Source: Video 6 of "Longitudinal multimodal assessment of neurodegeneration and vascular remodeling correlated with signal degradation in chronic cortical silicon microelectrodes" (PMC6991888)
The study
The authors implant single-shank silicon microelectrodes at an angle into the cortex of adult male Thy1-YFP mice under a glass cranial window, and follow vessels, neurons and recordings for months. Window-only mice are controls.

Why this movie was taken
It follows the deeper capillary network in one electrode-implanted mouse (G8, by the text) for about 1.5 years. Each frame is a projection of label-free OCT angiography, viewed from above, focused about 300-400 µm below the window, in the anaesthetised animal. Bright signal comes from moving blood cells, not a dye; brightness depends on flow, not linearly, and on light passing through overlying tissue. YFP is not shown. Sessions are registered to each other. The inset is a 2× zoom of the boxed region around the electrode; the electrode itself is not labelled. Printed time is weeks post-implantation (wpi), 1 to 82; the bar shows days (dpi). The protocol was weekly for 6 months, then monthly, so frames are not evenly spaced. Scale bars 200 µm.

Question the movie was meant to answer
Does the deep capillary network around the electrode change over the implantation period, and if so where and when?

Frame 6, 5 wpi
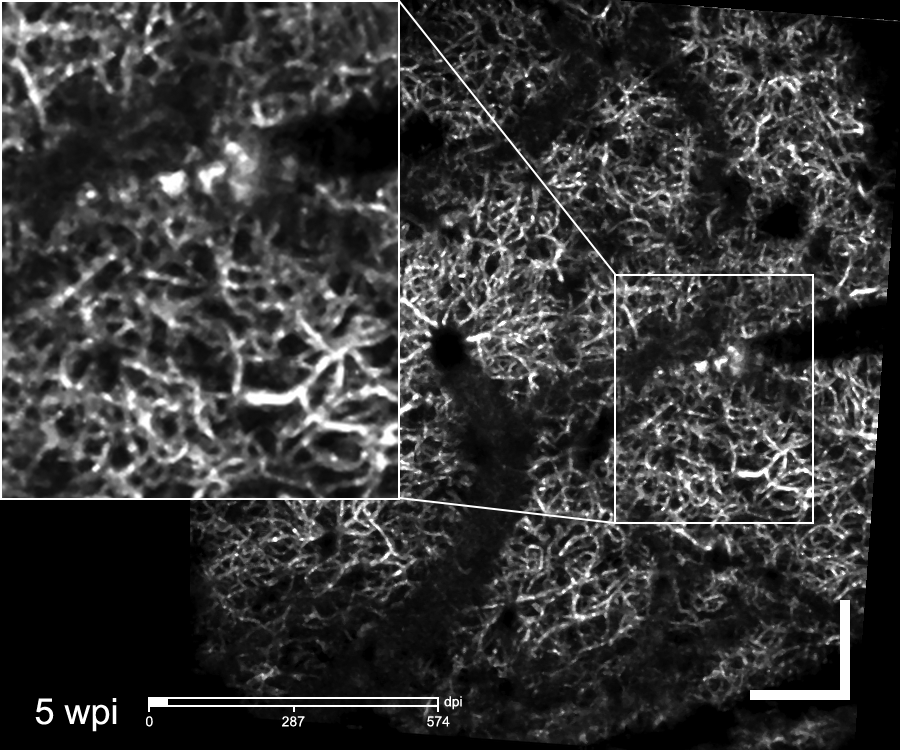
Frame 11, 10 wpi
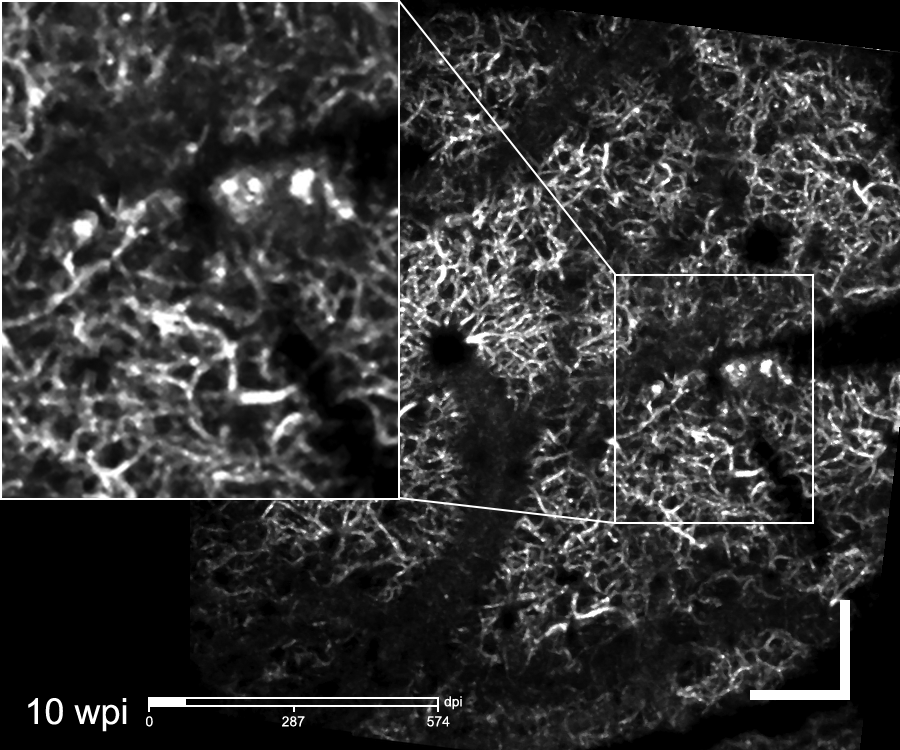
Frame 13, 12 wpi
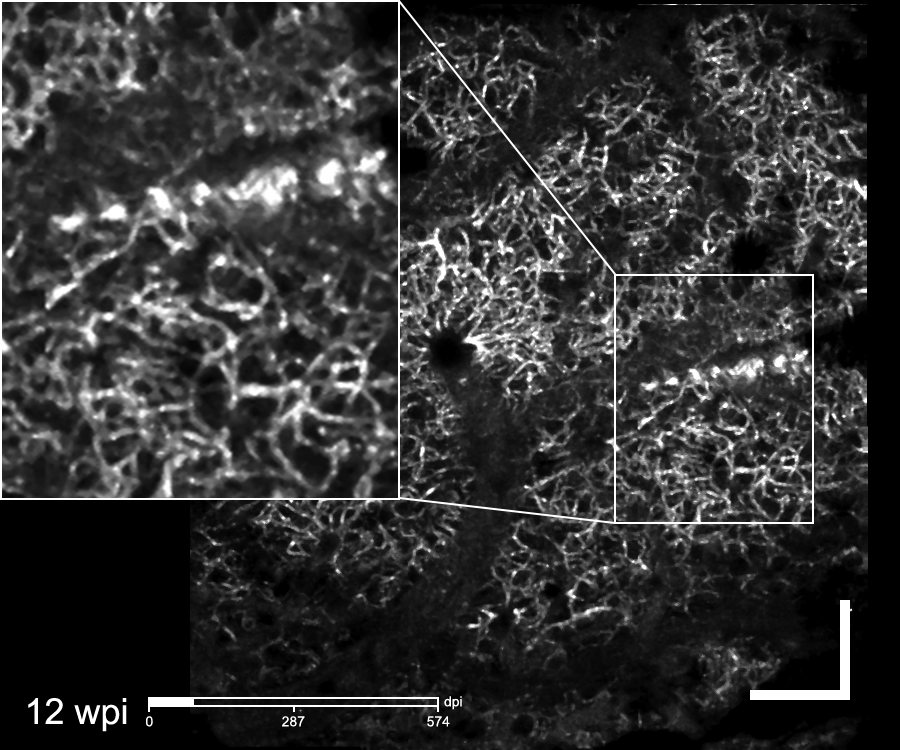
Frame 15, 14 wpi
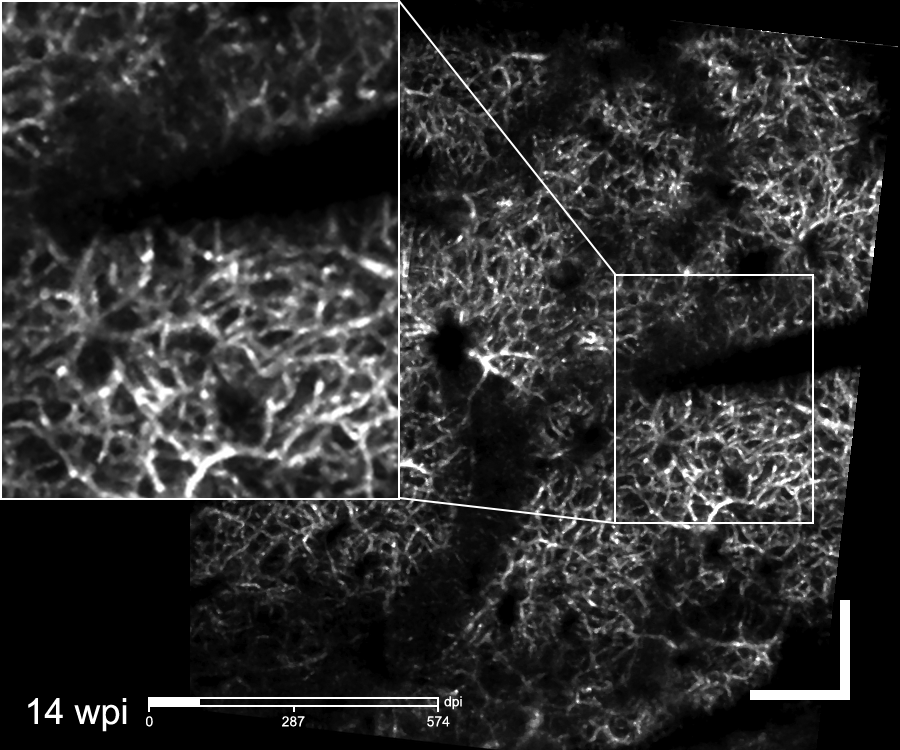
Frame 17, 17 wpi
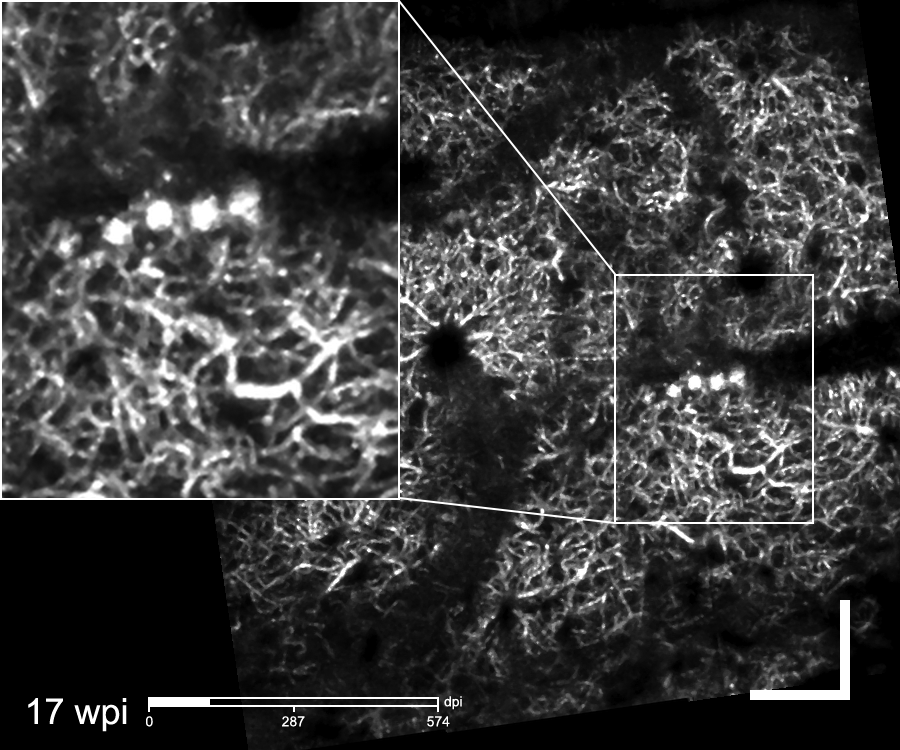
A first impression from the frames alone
A trailing-side dark landmark appears to migrate toward the shank over about a year, while the penetrating vessel away from the implant stays put. Seen: a similar round dark spot recurs in most sessions. It lies progressively closer to the shank: far from the box at 3-5 wpi, at its edge by 17-25 wpi, and clearly inside it from 33 to 58 wpi. By eye the total shift is on the order of 200 µm and needs proper measurement. The penetrating vessel away from the implant barely moves. In the first months the spot seems to move faster than the row of contacts, so the tissue between them would be shortening. Inference: trailing tissue may contract or be dragged toward the device (scar traction, volume loss, or dura pulling on the implant), rather than being stretched in the shank's wake as the notes propose. Alternatives: an overlying object sliding under the window, an oblique vessel sampled at different depths, or different spots mistaken for one. A mostly one-way trend despite fluctuating depth weakens the depth explanation.

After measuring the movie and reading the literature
Sliding dark spot is an overlying shadow
A dark spot that seems to creep about a third of a millimetre toward a brain implant is most likely a shadow sliding over brain tissue that hardly moves, and one mouse without an implant shows a similar sliding shadow.

First, what cannot be tested: no depth volumes exist in these files, so the object above the cortex is inferred, not seen.

The first reader saw a round dark spot closing on an implanted shank while a distant penetrating vessel stayed still, and proposed that trailing cortex contracts or is dragged.

The motion is real. In this one spot, tracking gives a decelerating, nearly one-way path: 115 um from its 2-week position by 5 weeks, 212 by 13, 309 by 37 and 322 by 58. The distant vessel moves little. 

The tissue does not follow. Were the spot a piece of cortex, capillaries beside it should travel with it. With spot and printed box masked, frames 6 to 21 give (-40,+73) px for the spot and at most 4 px per axis for capillaries. The spot slips across a recognisable network. At 4-12 weeks, flow signal inside it is near zero while YFP dendrites there are as bright as around it. 

It does not need an implant. Three sliding spots were found in 2 of 4 animals: two in this mouse, one far from the shank, and one in a window-only mouse, where the shadow moved (-65,+30) px while six capillary patches moved 4-7 px. The second electrode mouse and the other window-only mouse gave no clear case.

I therefore favour an overlying shadow (0.9 up to 37 weeks). Dura or scar as carrier is only somewhat favoured over glass debris or old blood.

Results against this reading: small-patch re-exposure tests were near chance; YFP inside the spot drops in many later sessions; real capillary shifts reach about 20 um by 37 weeks, and later matches are too weak to decide; the second spot is not separable from tissue at 25-42 weeks. In the second electrode mouse a vessel-like dark feature moves about 50 um toward the shank with capillaries around it, so real tissue motion near a shank remains possible there.

The source paper reports regrowth under the window, shadowing as a caveat and electrode drift, and shows this spot in Fig. S4 without remark. Figs 8 and 9 do not plot it. The nearest paper opened, PMC7011942, describes shadows from pooled blood and window residue in the same OCT method over hours. Only the slow slide over months is left as new, and it is mainly a warning: a dark spot here is not a tissue landmark until nearby capillaries are shown to move with it.

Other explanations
(1) Trailing cortex contracts or is dragged to the shank: needs neighbours to move with the spot. In G8 they do not; a small real shift of up to ~20 um by 37 wpi remains. As the cause of the spot's motion: 0.03. In G18 a different dark feature at (662,467) does move about 27 px toward the shank, with capillaries beside it also shifting (0,-7 to -16 px, some patches clipped or on the box line), so tissue motion near a shank is not excluded in general. (2) Oblique vessel sampled at varying depth: predicts motion that follows depth; the capillary layer stays matched and dendrites lie inside the spot; depth itself not measured. 0.03. (3) Different spots mistaken for one: small steps between sessions, area ~1000-1500 px when contrast is good; tracking is weak at 14-17 wpi. 0.02. (4) Registration drift: fixed vessel and capillaries. 0.02. (5) Within the shadow account: material on or under the glass, or pooled blood, rather than dura: about 0.4 together. The two G8 spots approach each other early (834 to 744 um by 5 wpi), against a pure rigid shift.

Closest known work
PMC7011942 (opened by keyword; same group, acute insertion): pooled blood casts a distinct shadow and loss of deep capillary contrast in OCT, surface debris or residue on the window can shadow structures beneath, and tissue displacement is measured by optical flow. Same: a shadow hiding deep capillaries. Different: hours, not months; no shadow tracked sliding over cortex. It is the nearest paper. PMC8785979 (opened by keyword): OCT-A tail artefacts and shadows under superficial vessels; a review of methods, nothing longitudinal. PMC6991888 (source, opened): electrode drift, regrowth. PMC7254351 (not opened, abstract only): de-shadowing of tail artefacts. What is left as new is only the slow months-long slide. Seven searches (six calls: 32-35, 37, 38, counted once each) found no report of it; limited search.

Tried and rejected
Unmasked patch matching: patches crossing the printed box are biased to zero shift; redone with masks. Small-patch re-exposure test: near the null, not used as proof. Automatic dark-spot linking: many edge and false links; only candidates checked by eye or by masked matching are kept. Video 7 candidate at (598,362): the tracker jumped onto the shank shadow (x 598 to 709), rejected. Video 7 candidate at (662,467): in the pictures a vessel-like dark feature with capillaries around it, moving with tissue, so not a sliding shadow. Video 2 track at frames 4-5 jumps (152,315), so the pairs start at frame 4 but the cleanest interval is frames 8-16. A static grey patch near (700,200) was at first confused with the spot in YFP.

